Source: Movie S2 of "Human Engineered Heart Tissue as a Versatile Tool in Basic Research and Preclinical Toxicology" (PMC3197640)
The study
The authors differentiate human embryonic stem cells (hES2 line) into a mixed, unpurified population containing cardiomyocytes, cast 600,000 cells per tissue in a fibrin gel around two elastic silicone posts in a 24-well format, and examine the structure, electrophysiology, mechanical function and drug responses of these engineered heart tissues (EHTs).

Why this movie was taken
It is part of the basic description of the EHTs. A single greyscale panel shows one human EHT spanned between two silicone posts, one towards the top and one towards the bottom of the frame. There is no fluorescent marker. The paper's system films EHTs with a camera placed above the incubator and calculates force from post deflection. No drug or electrical pacing is mentioned for this movie. The exact age of the tissue is not stated (EHTs were video-analysed between days 15 and 55). Frame interval and duration are not stated, and no clock is printed. Scale bar 1 mm.

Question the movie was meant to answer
Does the tissue or its posts move without stimulation and, if so, in what way and with what timing?

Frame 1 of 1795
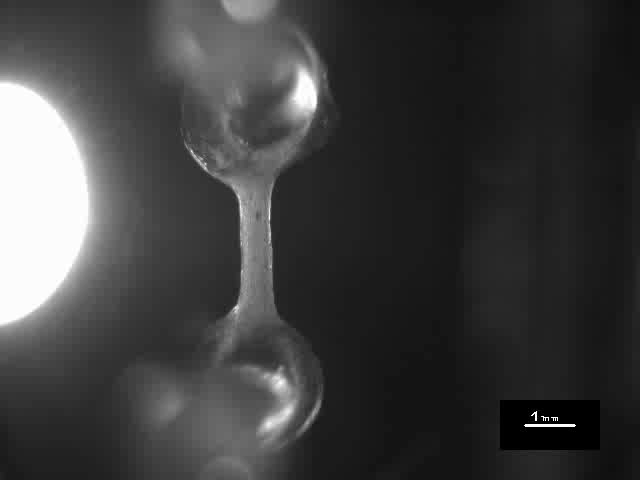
This human engineered heart tissue is a small muscle strip that pulls on its own force gauge: cells differentiated from human embryonic stem cells, cardiomyocytes among other types, were cast in fibrin around two elastic silicone posts. In such tissues the cells typically remodel and compact the gel, and the cardiomyocytes align along the line of tension between the posts and couple electrically through gap junctions. Spontaneously depolarizing cells can then pace the rest: calcium enters, triggers further release from internal stores to the extent these have matured, and sarcomeres shorten. Contraction would bend the posts inward, and their elastic recoil would re-stretch the muscle, so post deflection reports force. Without pacing or drug, the movie asks whether this tissue beats by itself, and with what rhythm.

Here the tissue is already well consolidated. It forms a smooth, continuous strip about 0.6 mm wide and 2.5 mm long that flares into a collar around each post, with concave flanks as expected of a gel drawn in under lengthwise tension. That shape probably reflects weeks of compaction, partly by non-myocytes, and does not prove beating. One frame cannot tell whether the muscle is relaxed or mid-contraction, so this post spacing serves only as a provisional reference.

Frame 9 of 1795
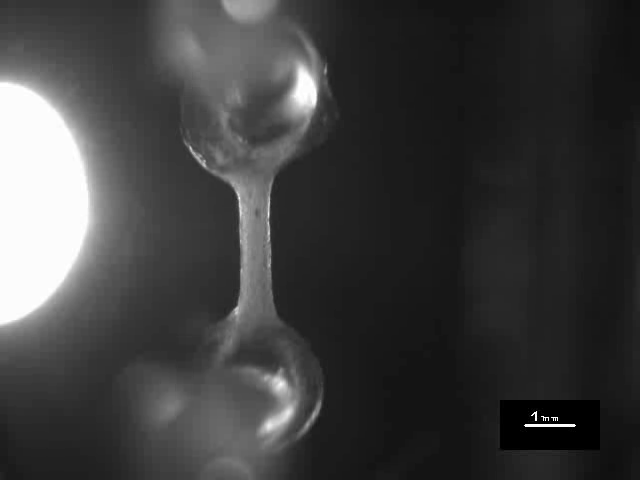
The muscle strip passes the peak of a contraction that began before the movie and starts to relax. Over the first few frames the strip is still shortening slightly, most clearly at the lower end. Both collars then reverse and move apart, each withdrawing about 0.05 mm from its innermost position by now. The dark speck in the upper strip moves less, because it lies nearer the middle of the muscle, where the pulls from the two ends almost cancel.

A turn from shortening to lengthening at both ends together is hard to explain by drift of the tissue or rack, which would carry the whole strip one way. It fits muscle in which activation is ending: calcium is probably being cleared from the cytosol by SERCA and the sodium-calcium exchanger, cross-bridges are detaching, and the bent silicone is springing back to re-stretch the tissue.

No stroke has yet been seen from its beginning, so a repeating beat is not shown. The opening post spacing is clearly shorter than the true resting length.

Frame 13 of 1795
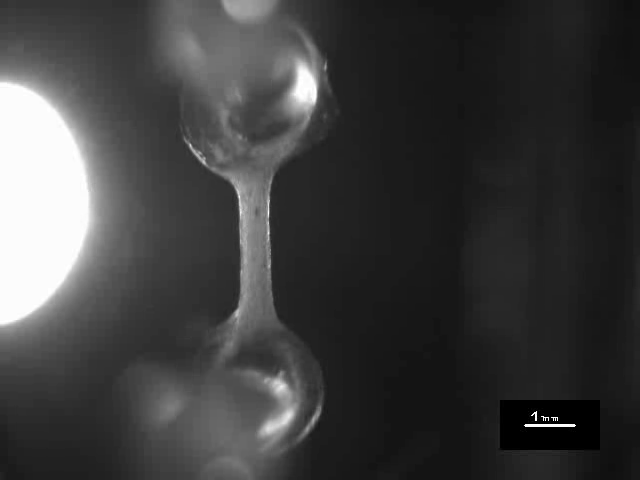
The muscle strip is in the fast phase of relaxation over these four frames. Each collar withdraws by roughly another 0.06-0.09 mm, the lower one at least as far as the upper, and most of the shortening present at the opening has now gone. The speck moves only a few hundredths of a millimetre because it sits near the still middle of the strip.

The lengthening is quicker here than just after the peak, as expected when falling calcium lets many cross-bridges detach while the posts are still bent and recoil strongly. The opposed movement of the two ends argues against drift. SERCA and the sodium-calcium exchanger probably clear the calcium, though no calcium is visible here.

The muscle is not yet quite at rest, so the present post spacing is a better provisional resting length than that of the opening frame but probably still slightly short. A single relaxation does not prove repeated beating.

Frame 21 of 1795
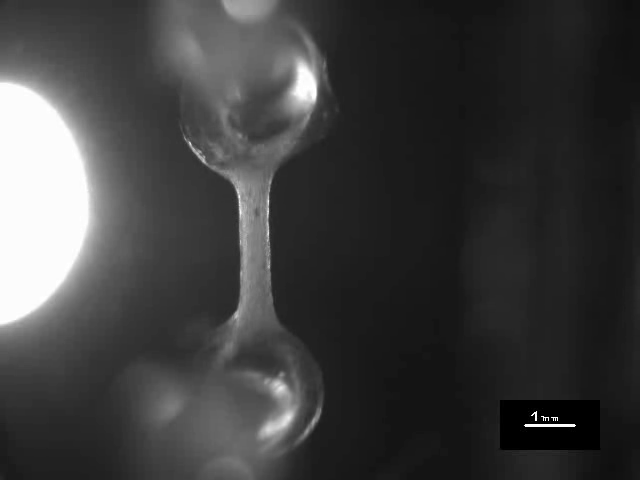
The muscle strip completes its relaxation and comes to rest. Both collars withdraw by a last 0.03 mm or so over the first three to six frames, more slowly than before, and then the speck, both collars and the strip's flanks hold their places. The decelerating finish and the plateau fit post recoil coming into balance with passive tension in the cells and the remodelled matrix, with few cross-bridges probably still cycling.

The levelling-off at both ends also argues against a continuing drift. A small outside disturbance that settled could look similar, but it would not easily draw the two ends inward together and then release them.

Stillness does not mean electrical silence: pacemaker-like cells could be depolarizing without producing force. Repeated spontaneous beating is still unproven, but this plateau gives a firm resting length against which to judge any inward stroke.

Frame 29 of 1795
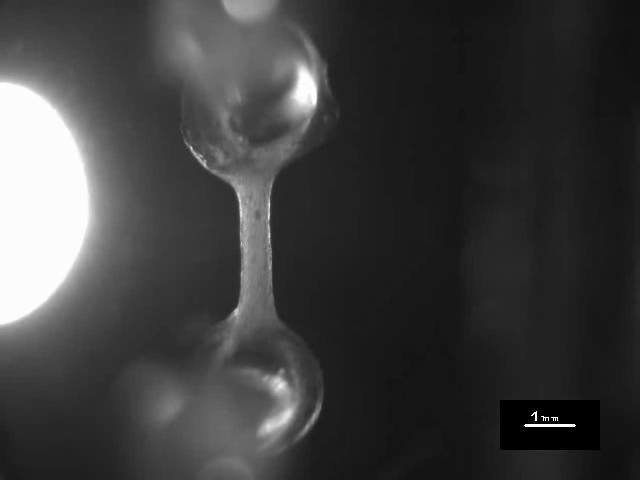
The muscle has begun to contract, giving the first inward stroke seen from its beginning. It holds its resting length until about frame 25, then within some four frames both collars shift toward each other by roughly 0.08-0.1 mm each. The speck moves by about 0.05 mm, less than the collars because it lies nearer the strip's still middle. Opposed movement of similar size at the two ends means the muscle itself is shortening and bending both posts, not that the tissue or rack is drifting.

A cardiomyocyte or small group has probably reached threshold, and the action potential has spread through gap junctions. Calcium entry, with added release from stores, would then let cross-bridges shorten enough sarcomeres together to bend the silicone. Such stores do contribute in human embryonic stem cell-derived cardiomyocytes (PMC2671137). The abrupt start after a still period suggests coordinated activation, although neither calcium nor conduction is visible here.

The stroke strengthens the reading of the opening movement as the end of an earlier beat. With no pacing mentioned, it looks spontaneous, but its peak, return and rhythm remain to be seen.

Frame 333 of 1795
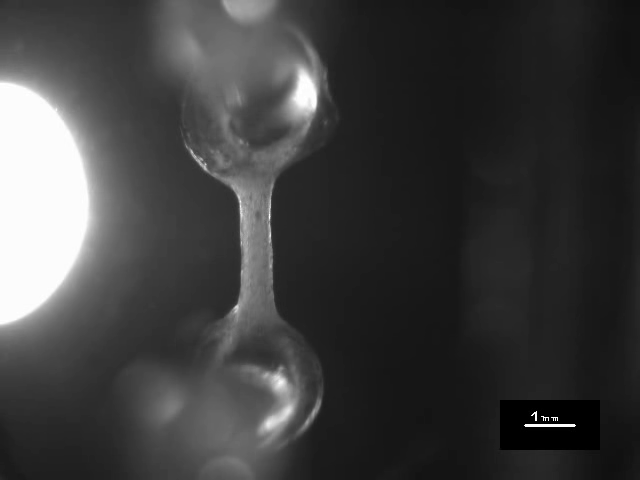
The tissue beats by itself: the cardiomyocytes have run through eleven contraction cycles since the first stroke, with onsets 27 to 29 frames apart and none missing. At each beat the two collars approach each other by about 0.27 mm in all, the strip between them shortens by about 8%, and it thickens by about 5%. Thickening of that size keeps the strip's volume nearly constant, as expected when muscle fibres shorten along their length.

Shortening takes about four frames, whereas relaxation takes roughly ten to twelve and is followed by about ten frames of rest. The latest stroke is under way now. Fast shortening and slower return fit coordinated excitation followed by more gradual calcium removal by SERCA and the sodium-calcium exchanger, with post recoil re-stretching the muscle. The rest probably gives pacemaker-like cells time to reach threshold again.

Stroke size and resting length match from beat to beat, so there is no visible fatigue or progressive tonic shortening. The rhythm is steady so far, but the unknown frame interval prevents a rate in beats per minute.

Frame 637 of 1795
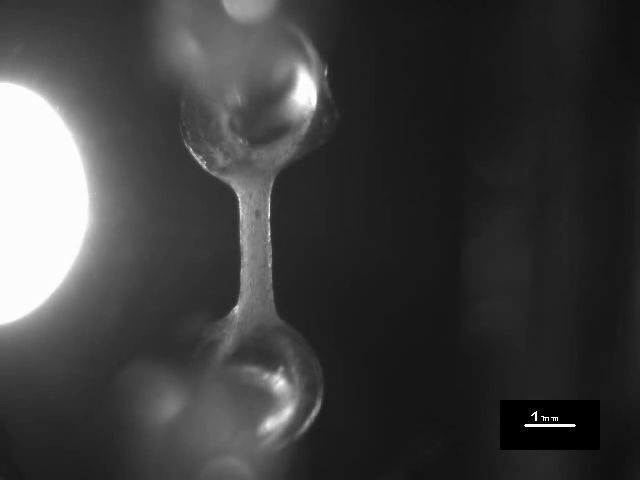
The tissue keeps up its own beat with no visible change in its working state. Eleven more cycles have passed without a pause or an extra beat. In the latest one the collars come to rest for about ten frames, then move toward each other by about 0.27 mm in all within four or so frames, and by now the strip is lengthening again.

Stroke size, resting length and collar shape match earlier beats, arguing against visible fatigue, growing tonic contraction or slippage on the posts. Calcium removal between beats is evidently sufficient to let the muscle return to a similar resting length.

The cycles average 27 frames, close to the first series, but single intervals now range from about 25 to 30. The rhythm is therefore regular without being metronomic. One dominant pacemaker site, probably automatic cardiomyocytes driving coupled neighbours, would explain it, with the diastolic depolarization reaching threshold slightly early or late.

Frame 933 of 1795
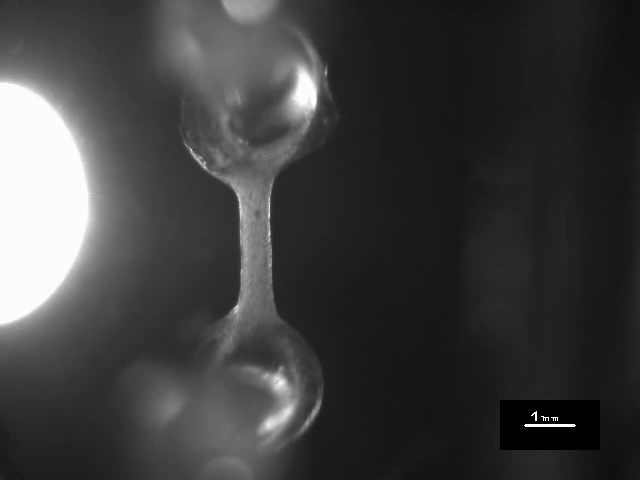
The engineered muscle is still beating on its own, with no visible change in working state. Eleven further cycles follow one another without a dropped or extra beat. In the latest one the collars hold still for about ten frames, then approach each other by about 0.27 mm in all within four to six frames, and by now the strip is starting to lengthen again. Resting length and collar shape match earlier beats, so the cardiomyocytes still clear calcium well enough to relax, and the remodelled matrix shows no creep.

The cycles again average 27 frames, so the mean rate has not changed, but single intervals spread from about 24 to 29 and are less even than at first. Pacemaker-like cells probably reach threshold with growing scatter, although a shift of the leading site between nearby groups would look the same.

Successive strokes show no strong-weak alternation and stay alike in size after shorter and longer pauses. That suggests similar calcium release and cell recruitment from beat to beat.

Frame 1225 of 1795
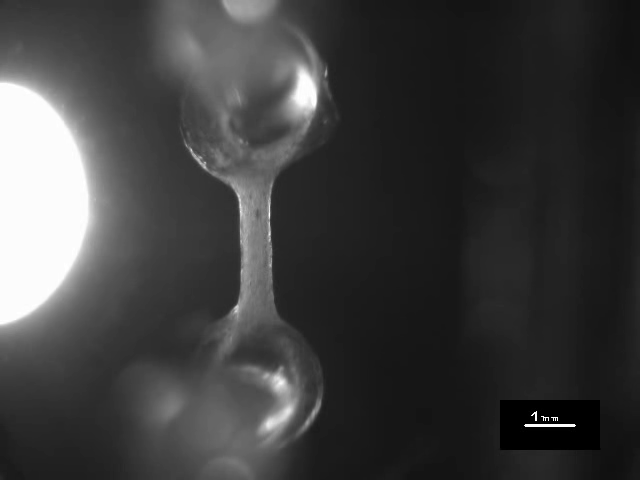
The tissue keeps its own beat, and its working state is unchanged. In the latest cycle the muscle finishes one relaxation, rests for about ten frames, then draws the collars together by about 0.27 mm in all within four or so frames, and is already easing back by now. Resting length and stroke size match the earlier beats, so the muscle shows neither fatigue nor failing relaxation, and its grip on the posts holds.

Eleven cycles have passed with none dropped, averaging 26.4 frames against about 27.6 at the start, and the last two before the present beat are the shortest, at about 23 and 24. The beat is therefore quickening by a few percent. Pacemaker-like cells may be reaching threshold slightly sooner, for example because of a small temperature change or ordinary drift in their ion currents. The early beats are still full-sized and no compensatory pause follows, which gives little sign of ectopic firing, though a shift of pacemaker site cannot be excluded. The trend is small and may not last.

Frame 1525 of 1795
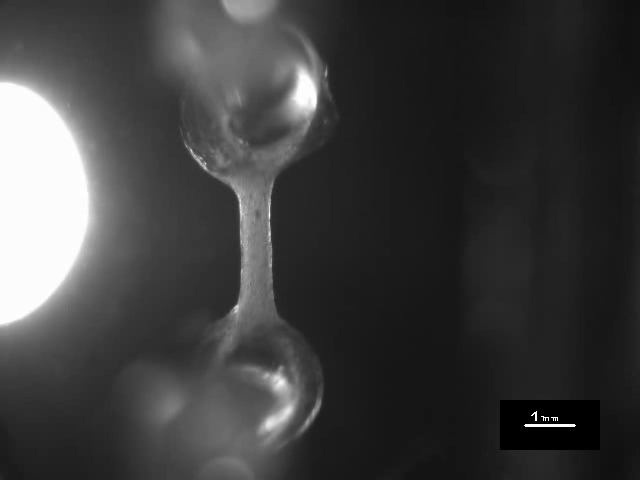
The muscle has quickened its spontaneous rhythm while keeping the same stroke. Twelve cycles, not eleven, fill the roughly 300 frames since the last sampled stroke. They average 25 frames, about 9% shorter than at the start, and the last four take only 23 to 24. Pacemaker-like cells are probably reaching threshold sooner, because of slight warming, drifting ion currents or a change of leading site; nothing here tells these apart.

In the latest cycle the collars finish moving apart, rest for a little under ten frames, then come together within about four. The muscle is just past its peak and still mostly shortened now.

The shorter cycles come mainly out of the rest period, while the contraction itself lasts about as long as before. The collars still approach each other by about 0.27 mm and return to the same resting position. Calcium handling therefore keeps up with the faster rate, with no sign of fatigue, tonic shortening or creep of the remodelled matrix.

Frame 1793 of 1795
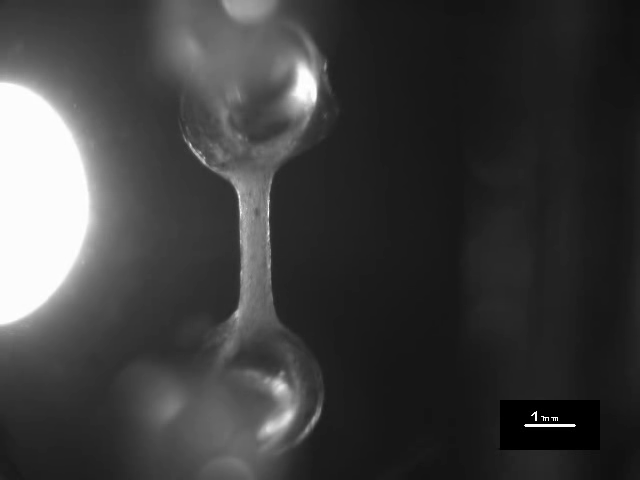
The muscle completes another spontaneous beat and ends the movie almost fully relaxed, in the same mechanical state as at the start. The collars are nearly still for about ten frames, then approach each other by about 0.27 mm in all within about four. They then ease back over some ten frames, so shortening is again faster than lengthening. That fits synchronous activation of coupled cardiomyocytes, then slower calcium removal and cross-bridge detachment, with post recoil re-stretching the strip.

This stroke comes about 261 frames after the last sampled one and closes ten cycles averaging 26 frames. The series is uneven: early in it intervals near 23 and 27 frames alternate for a few beats, and the last three lengthen to 27 to 29. The quickening has therefore reversed to about the opening rate. Two competing pacemaker sites or unstable diastolic depolarization could produce such irregular timing; the movie cannot separate them.

No beat is dropped, and the strokes stay of similar size. The repeated return to the same length shows no visible fatigue, rising resting tension or loosening on the posts.

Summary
This human engineered heart tissue is a spontaneously active muscle working against two elastic springs. Its cardiomyocytes probably couple through gap junctions, so an action potential from pacemaker-like cells recruits the strip almost at once. Calcium then drives sarcomere shortening, and calcium removal and post recoil restore length. None of these molecular steps is visible here.

The movie opens at the peak of a contraction. The strip relaxes by about frame 16 to 19, rests, and contracts again from about frame 25. In all there are 68 contractions, counting the opening one, at intervals averaging 26.5 frames. At each beat the upper collar moves about 0.13 mm and the lower collar at least as far in the opposite direction, so they approach by about 0.27 mm. The strip shortens by about 8% along its whole length and thickens by about 5%, which keeps its volume nearly constant. Shortening takes about four frames, relaxation roughly ten to twelve, and rest about ten. Resting position and stroke stay nearly constant, with no visible fatigue or creep.

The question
Yes: with no pacing mentioned, the tissue contracts rhythmically and both ends move toward each other. Frames 21 to 29 show rest giving way to shortening, and frames 333 and 1793 close cycles with fast shortening and slower relaxation. Every beat can be followed, with none dropped and no arrest. Timing is broadly regular but not metronomic: intervals range from 23 to 30 frames. Cycles average about 27.6 frames at first, shorten to about 25 between frames 1217 and 1518, and lengthen again to 27 to 29 at the end. The movie answers clearly that the tissue beats, how it moves and with what relative timing. Without a frame interval there is no rate; ordinary video speed of 25 to 30 frames per second, which is only an assumption, would give about 57 to 68 beats per minute. Without post stiffness there is no force. Spontaneity rests partly on the absence of any mentioned stimulation.

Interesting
First, the beat quickens by about 9% and then slows again, and the scatter of intervals grows from about 3% in the first eleven cycles to about 6–7% in the last eleven. Unpaced human embryonic stem cell-derived beating clusters averaged about 2% (PMC6773847). Drifting pacemaker currents, temperature or competition between pacemaker sites could explain it. I am confident of the variation and unsure of the cause. Voltage imaging of where each beat starts, at controlled temperature, would separate these.

Second, stroke size barely changes and shows no relation to the preceding interval. Either calcium stores refill fully within the shortest rest, or force depends only weakly on them. Stores matter in human embryonic stem cell-derived cardiomyocytes, where blocking SERCA cut the calcium transient to about a fifth (PMC2671137), so I lean toward full refilling. Confidence is low, because intervals span only a narrow range. Paced tests with widely varied intervals, with and without ryanodine, would check this.

Third, the strip shifts sideways by about 0.02 mm at each contraction and returns at rest (compare frames 1 and 21). Unequal attachment around the collars or uneven cardiomyocyte distribution could pull off-axis. I am confident of the shift and unsure of the cause. Two-dimensional strain tracking, then sarcomere staining of the same tissue, would test it.

